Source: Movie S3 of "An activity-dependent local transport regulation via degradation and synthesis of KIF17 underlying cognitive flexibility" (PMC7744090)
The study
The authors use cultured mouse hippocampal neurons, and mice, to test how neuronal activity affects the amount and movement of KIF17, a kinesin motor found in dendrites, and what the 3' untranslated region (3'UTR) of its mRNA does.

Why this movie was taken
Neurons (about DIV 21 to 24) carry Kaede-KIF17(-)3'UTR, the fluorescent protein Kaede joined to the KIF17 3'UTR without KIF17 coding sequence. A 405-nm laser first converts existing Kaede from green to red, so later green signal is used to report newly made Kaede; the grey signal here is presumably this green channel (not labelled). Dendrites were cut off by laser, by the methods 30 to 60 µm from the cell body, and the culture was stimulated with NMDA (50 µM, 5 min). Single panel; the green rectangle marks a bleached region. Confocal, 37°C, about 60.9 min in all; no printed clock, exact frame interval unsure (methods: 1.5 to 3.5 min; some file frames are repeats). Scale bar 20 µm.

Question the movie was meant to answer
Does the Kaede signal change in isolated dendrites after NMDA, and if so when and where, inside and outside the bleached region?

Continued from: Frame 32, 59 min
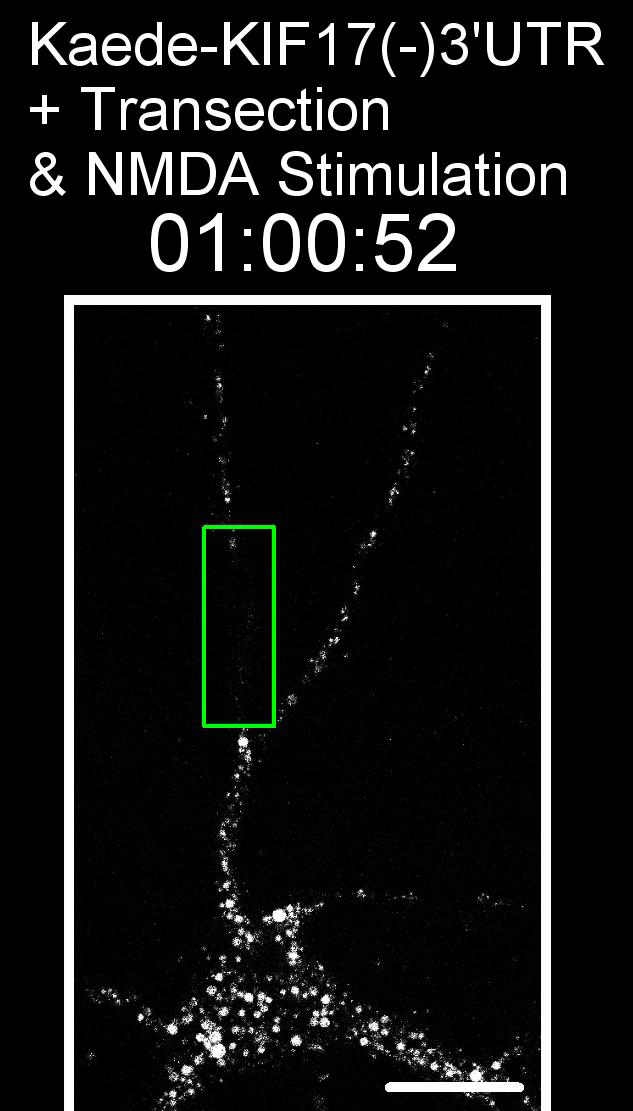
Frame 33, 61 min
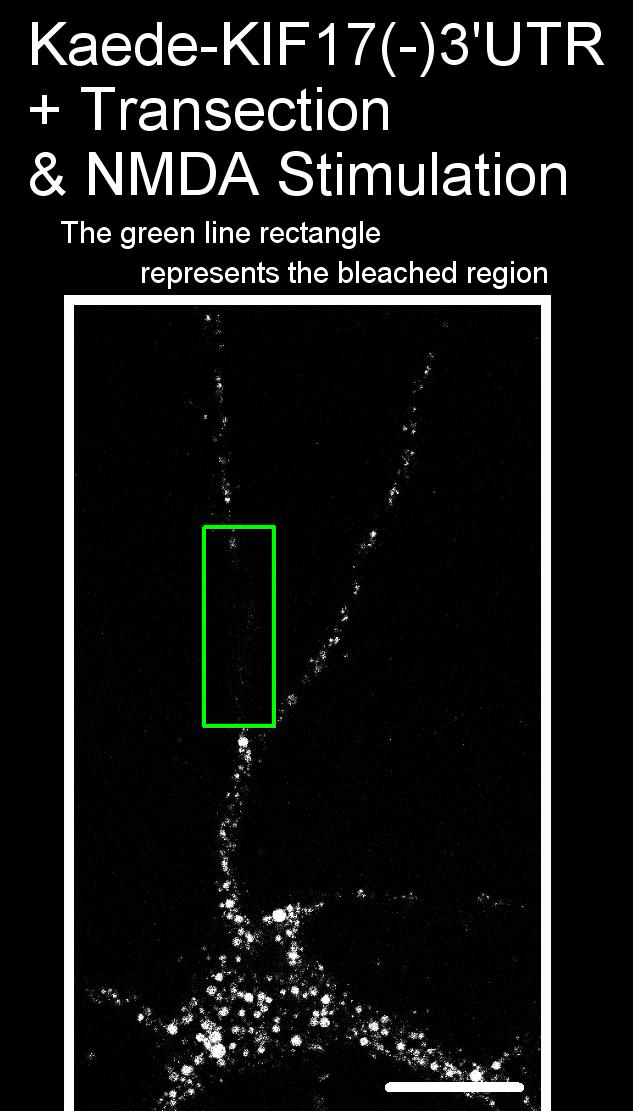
The neuron has not moved on biologically: every punctum in the soma, stem and both arms matches the 1:00:52 image, so that exposure is simply being held, and the match says nothing more about organelle or protein stability.

The caption from the opening returns, naming the outlined proximal stretch of the left arm as the bleached region. That stretch tests chiefly whether Kaede spreads, from the soma side or from the isolated side, and the dendrite ends the hour with only weak haze and a punctum near the distal edge. Neither side has refilled it, probably because Kaede is held in aggregates or organelles, or because the shaft is blocked or damaged there. The same damage could explain why no strong local synthesis shows inside it.

The part of the left arm beyond it is the better test of local synthesis, and it began nearly dark and now carries a row of puncta. Signal there need not all be new, since focus changed as it appeared. The converted-Kaede channel would control for focus, and an isolated dendrite without NMDA would show whether the gain depends on stimulation.

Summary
The system is a mature hippocampal neuron whose dendrites can hold mRNAs and ribosomes, and so may make protein without the soma. Kaede carries the KIF17 3'UTR, so new green signal should report translation directed by that sequence. NMDA receptors admit calcium, which can raise or lower dendritic translation.

At 0:00 green signal was scarce in both dendritic arms. Weak signal appeared along both by 8:18, first in the proximal left arm. Between 11:04 and 13:50 the distal arms, stem and soma brightened about 4- to 7-fold, while the bleached stretch gained only about 1.5-fold. The soma's puncta changed appearance in the same step, so a focus shift contributed. No sustained rise followed: between 24:54 and 35:58 the distal left arm lost more than half its signal, the distal right arm and soma also dimmed, and the stem stayed level, which fits drifting focus better than degradation. The arms then stayed near that lower level. Larger puncta kept their order, fitting aggregates or confined organelles better than free reporter. Nothing on screen dates the cut or the NMDA pulse.

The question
Largely yes for outside the bleached region, where Kaede signal ends well above its start, including in the left arm beyond it, which is probably the isolated part. The main gain comes by 13:50 and is partly lost later. Inside, weak haze rises by 8:18, peaks near 16:36 and falls by more than half, leaving one punctum near the distal edge. Distal gain across an unfilled gap fits local synthesis better than supply from the soma. The stem, already resolved as puncta at 0:00, stays more than three times brighter throughout the second half hour, so focus alone is unlikely. In the study's other movies, an uncut neuron given NMDA also brightens and then levels off in its dendrites, an unstimulated one stays nearly flat, and anisomycin, which blocks translation, leaves dendrites almost dark. NMDA-driven synthesis is therefore the likeliest source, but those are other, uncut cells, and no cut dendrite without NMDA is shown here.

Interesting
1. The bleached stretch does not refill within an hour. It lies roughly 28 to 58 µm from the soma, matching the cutting distance, so a sealed cut or local damage may block entry; aggregation of new Kaede, leaving little mobile protein, is as likely. Confidence is moderate. Bleaching an uncut dendrite and filling the cell with a soluble dye would separate these.

2. A bright punctum sits at the fork, just proximal to the bleached stretch, from 13:50 to the end. It could be cargo stalled near a cut, an aggregate, or an organelle lodged at the branch point. Confidence is low. LAMP1 labelling and comparison with uncut forks would test this.

3. The left arm beyond the bleached stretch keeps its course and ordered puncta, without obvious retraction or fragmentation. If the cut succeeded, this suggests the isolated dendrite survives the hour despite injury and NMDA. Confidence is low to moderate, because puncta outline the shaft poorly. A membrane marker, calcium imaging and puromycin labelling would test integrity and translation.

